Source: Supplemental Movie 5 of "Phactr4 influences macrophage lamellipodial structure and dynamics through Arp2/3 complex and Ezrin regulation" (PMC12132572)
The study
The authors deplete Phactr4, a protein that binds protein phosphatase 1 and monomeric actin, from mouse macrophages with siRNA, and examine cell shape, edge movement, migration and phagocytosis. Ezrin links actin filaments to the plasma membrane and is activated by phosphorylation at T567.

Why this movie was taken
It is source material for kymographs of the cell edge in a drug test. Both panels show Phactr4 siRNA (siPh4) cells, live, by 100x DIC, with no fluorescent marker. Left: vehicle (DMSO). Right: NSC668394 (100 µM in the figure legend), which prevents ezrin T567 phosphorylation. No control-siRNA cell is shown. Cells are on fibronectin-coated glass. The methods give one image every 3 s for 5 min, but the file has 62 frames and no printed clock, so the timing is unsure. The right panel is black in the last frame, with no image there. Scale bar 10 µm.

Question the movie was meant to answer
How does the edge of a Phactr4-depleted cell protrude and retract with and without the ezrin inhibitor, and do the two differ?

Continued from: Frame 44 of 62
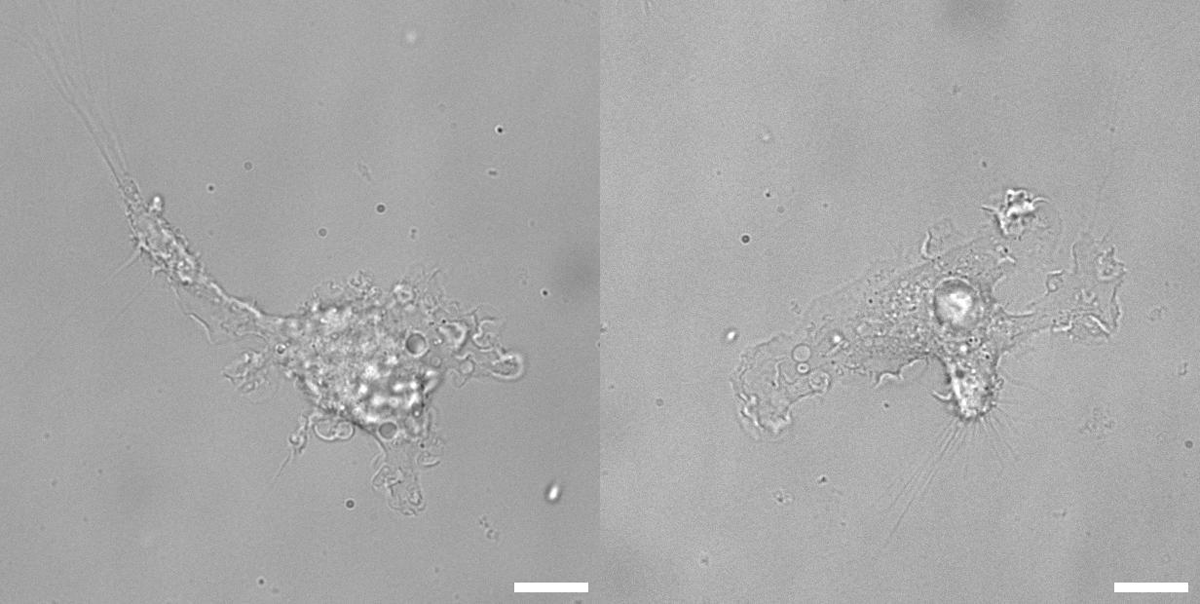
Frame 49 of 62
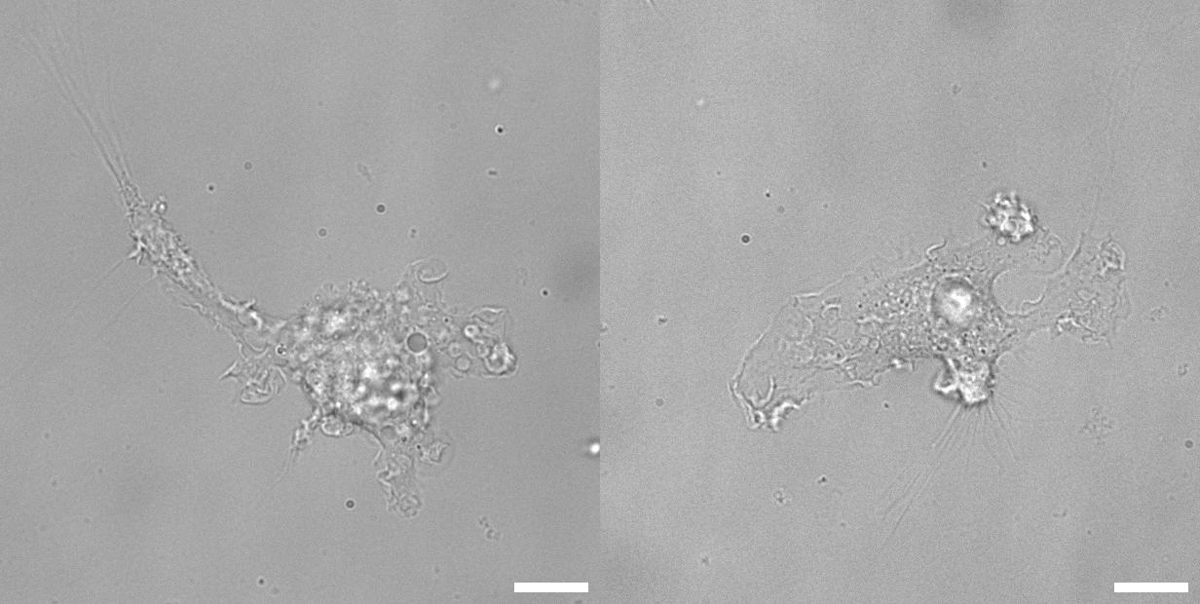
The treated cell widens its lamella sideways instead of lengthening it. Both margins behind the tongue push out, the upper by about 2 µm, until the narrow neck is filled by one broad sheet with fine folds, probably from actin polymerising along the flanks. The far rim barely moves, while the raised corner lifts out of focus, then collapses into a thick ruffle and loses about 1 µm. The tail draws in by roughly 2 µm, so contraction at the rear accompanies spreading elsewhere.

The two circles at the tongue's base fade, and one becomes irregular as folds cross them; the flank ring opens into a loop and disappears. My call of sealed macropinosomes there was too confident, though focus or fusion could also hide vesicles. The vehicle cell's large circle stays sharp, still favouring a macropinosome, while the smaller one near its lower lobe grows faint.

The vehicle cell also opens thin sheets, on its upper margin and near the tail base, but its side lobe loses about 1 µm as the tip thickens into a ruffle. The sheets are smaller, but new margin is not unique to the drug-treated cell.

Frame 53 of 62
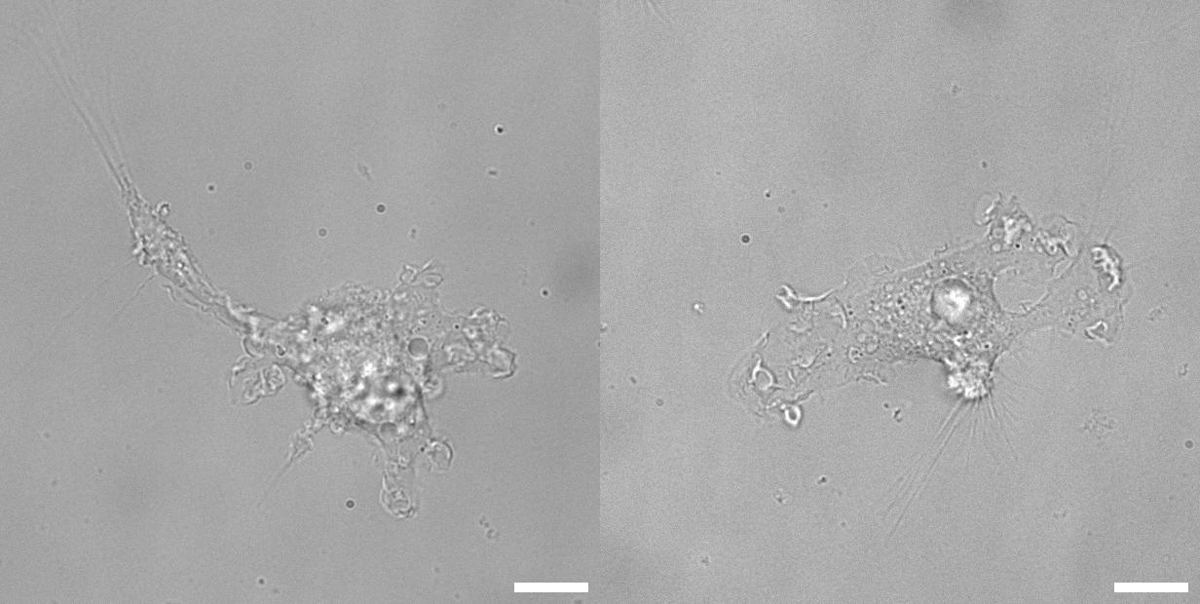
The treated cell swaps sideways spreading for ruffling. On the upper flank it had just widened, the margin lifts within about two frames into a tall branched fold that persists, so this gain was poorly anchored. The tongue keeps its reach, but its thick corner ruffle separates into an inner ring and an outer loop while a thin rim remains beyond them. Actin is probably still pushing at the rim while slack membrane buckles behind it. The upper crest first compacts into a ball, then fans out thin rounded sheets as a second ruffle rises beside it. The opposite sheet also thickens into a ruffle, and the tail body narrows and draws in by about 1 µm.

The vehicle cell holds its lobe tips. Its lower lobe gains a ring-like fold at the tip, and the flap beside it curls into a loop. The large circle keeps its round outline and its place, now about 2.7 µm across with a somewhat fainter rim, so it still reads best as a macropinosome.

Both edges fold new membrane without large retraction; the treated cell simply does so over a broader sheet.

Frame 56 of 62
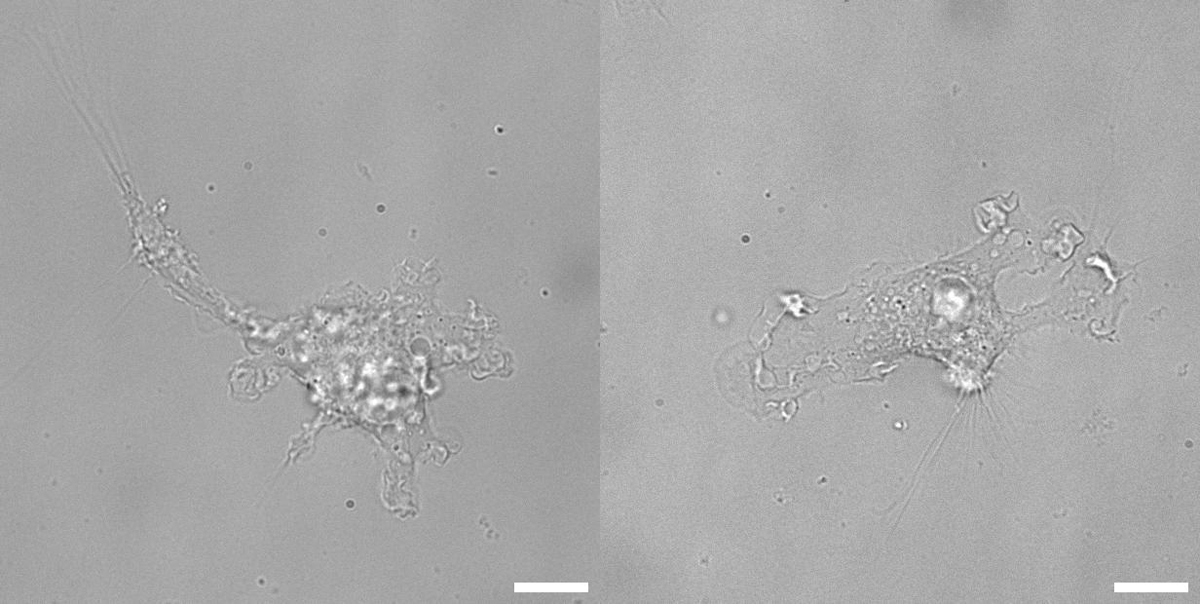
The treated cell starts another flat protrusion at the tongue. A smooth, rounded, very thin sheet slides out past the folds and gains roughly 1.5 µm, mostly before the last frame, while the ring and folds behind it stay near their former position. Actin polymerisation at an anchored rim probably drives this, since the folds have not simply unrolled. Elsewhere the same cell both gains and gives ground: the lower margin of the opposite sheet draws in by about 1 µm while a small, faint sheet bulges out just above it, under a tall ruffle trailing fine fibres. The tail body retracts by nearly 1 µm. The fanned-out upper crest rounds up into a compact ruffle, and several clear circles appear at its base and persist. They could be new macropinosomes, but earlier circles at the tongue's base disappeared, so I would not assume sealing.

The vehicle cell mainly folds in place. Its lower flap collapses, the lower lobe's ring crumples, and both main lobe tips hardly move. This bout again favours flat advance in the treated cell, but its simultaneous losses argue against uniformly easier protrusion.

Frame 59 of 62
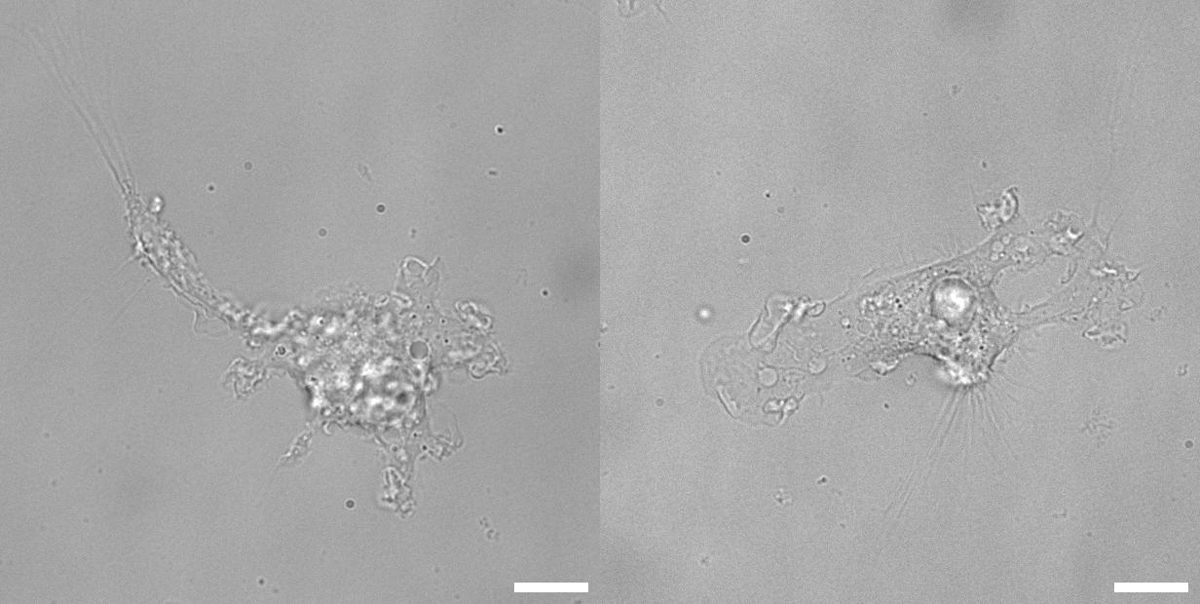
The treated cell keeps its flat bout going at the tongue: the thin sheet gains about another 2 µm while the fold that tied the inner ring to the upper flank lets go of the ring and opens into a loop on that flank. Advancing rim with folds left behind fits actin polymerisation on an anchored front, not simple unrolling. The freed ring rounds into a clean circle about 2.5 µm across within roughly two frames, as a closing macropinocytic cup would, and a second circle sits behind it; those under the upper crest persist. Macropinosomes are plausible, though sealing remains unproven. The opposite sheet's tall ruffle fades and its thin margin fans out by roughly 1 µm; the tail fibres sharpen too, so a focus change may exaggerate that flattening. The tail body draws in by another 1 µm or so.

The vehicle cell unfolds a small rounded sheet on its upper margin while its side lobe crumples and its lower lobe tip stays put. Its large circle keeps its outline in the same place, still favouring a persistent macropinosome. Both cells thus open sheets, but only the treated one sustains a broad advance in this interval.

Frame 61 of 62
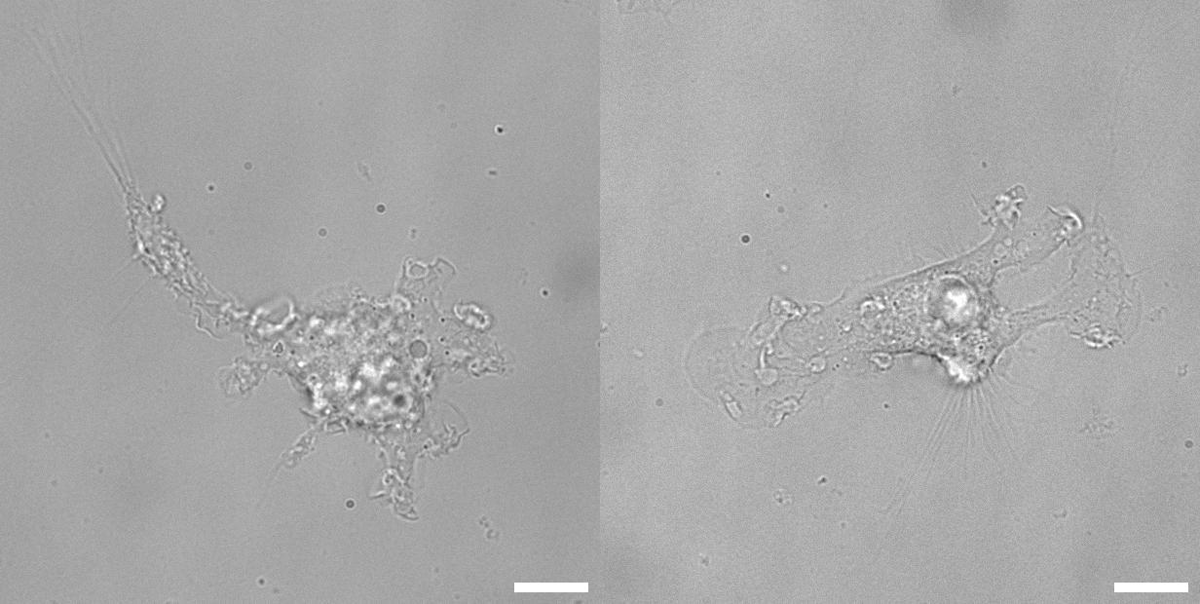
The treated cell now spreads flat at both ends. Its tongue pushes the thin, smooth rim out by nearly another 2 µm, leaving the folds behind, and the loop on its upper flank collapses into a compact ruffle. The opposite sheet clears most of its folds in the first frame and becomes a broad, rounded fan with little gain in reach. That probably returns slack membrane to the sheet, although focus may still exaggerate it. The neighbouring branch curls its tip into a tall crescent, so ruffling persists, and the circles behind it keep their outlines.

The vehicle cell opens a thin rounded flap beside its lower lobe and raises a looped ruffle near the tail base. Its main lobe tips barely move, and its large circle stays crisp.

Overall, both cells protrude, fold and probably take up fluid; the treated one makes broader, more sustained flat advances, but in bouts. That is compatible with active ezrin restraining the edge, but one cell per condition, without a control-siRNA cell, cannot establish it.

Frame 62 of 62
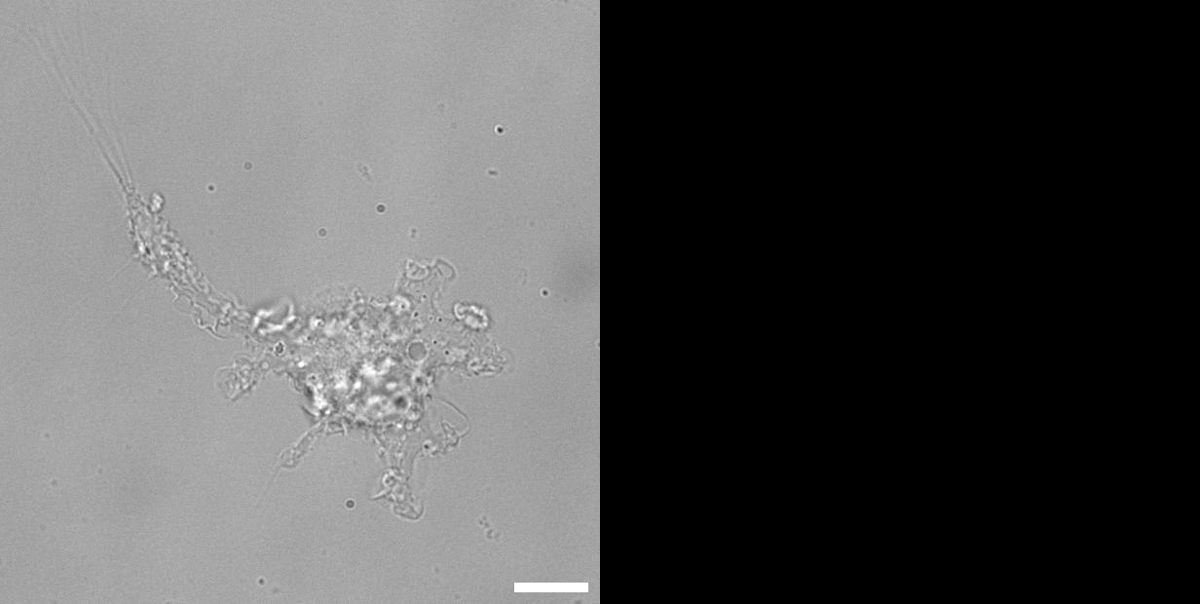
The vehicle cell keeps folding its edge in place over this single frame step. Its lower and side lobes hold their reach while the folds on them rearrange slightly, and the thin flap beside the lower lobe keeps its curved rim. The ruffle near the tail base stays raised and looks a little thicker, so actin is probably still lifting membrane there. The large circle remains round and in place, consistent with a persistent macropinosome. The tail and its retraction fibres do not visibly change, so there is no sign of rear release in this step.

The treated cell has no image here, so this frame says nothing about its last flat advance, and the missing image is not a cell response. The comparison therefore ends at the previous frame: the treated cell made broader flat advances, in bouts, while both cells kept ruffling. Looser ezrin tethering could explain that, but so could differences in adhesion or between individual cells. Kymographs from many cells, with a control-siRNA group, would be needed to separate these.

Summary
A macrophage edge advances when actin polymerises against an anchored membrane. Poorly anchored sheet lifts into ruffles, while actin flow and contraction pull membrane back. Times assume 3 s per frame, which is unconfirmed.

The vehicle cell repeatedly opened small sheets and folded them. Its lower lobe tip hardly moved. Its side lobe drew back about 3 µm, pushed out about 5 µm in steps (frames 24–42, 69–123 s), then lost about 2 µm and ended near its start. Its tail end shortened only about 1–2 µm. Two clear circles formed, at the lower lobe (frames 6–8) and the side lobe (frames 20–25), moved bodyward and shrank; both are probably macropinosomes.

The inhibitor-treated cell pushed a flat tongue out by roughly 10 µm by frame 20 (57 s). It then lost no more than about 2 µm while ruffling (frames 25–53, 72–156 s), and advanced again by about 6 µm (frames 53–61, 156–180 s). Its original fan did not simply enlarge: the margin joining the upper crest to the opposite sheet was lost at about frames 20–23, and a deep bay separated them by frame 38 (111 s). Its tail body drew in by about 13 µm up to frame 53.

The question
The movie answers this partly. The vehicle edge protruded in smaller sheets that folded or fell back with little net gain (frames 6, 20, 44–49, 62). The treated edge ruffled too, but its tongue made longer flat advances and largely held them (frames 9–20, 53–61). It also stalled and lost ground elsewhere (frames 25–29, 44, 56), so protrusion was not uniformly easier.

In the study's companion movie without drug, the control-siRNA cell holds one broad, ruffled fan and the Phactr4-siRNA cell has a compact body with small lobes and a long tail. The treated cell here starts out closer to the former and the vehicle cell to the latter, but each is one cell. The difference is in the direction expected if active ezrin restrains the edge. Yet macrophages lacking ezrin, radixin and moesin ruffle and migrate normally (PMC11535515), and this inhibitor has been used to block phosphorylation across that family, not ezrin alone (PMC7508224). With no pre-drug view, no control siRNA in the drug test and uncertain timing, the movie cannot show that the drug, or ezrin, caused the difference, or that normal behaviour was restored.

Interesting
1. The treated cell's rear drew in about tenfold farther than the vehicle cell's, and the difference was already clear by frame 12. Ezrin inhibition might ease rear release, or a front advancing elsewhere might pull the tail in. I am confident of the difference, not its cause. Test: track rears in many cells before and after drug, with an adhesion marker and non-phosphorylatable ezrin.

2. The vehicle cell's large circle shrank from about 3.6 to 2.5 µm across between frames 25 and 62, roughly a third of its starting volume if spherical. Macrophage macropinosomes elsewhere fall to about 20% of their volume within 10 minutes (PMC9203271), so this looks like a sealed vesicle losing fluid, with no sign of slow maturation. Sealing is likely; a Phactr4 effect is untested. Test: pulse with fluorescent dextran, image Rab5 and Rab7, and compare with control siRNA.

3. The treated tongue buckled behind a rim that stayed out (frames 33–38). Rim adhesions may hold while actin flow compresses slack membrane. I am moderately sure. Test: image F-actin flow, paxillin and membrane together, with TIRF for contact.

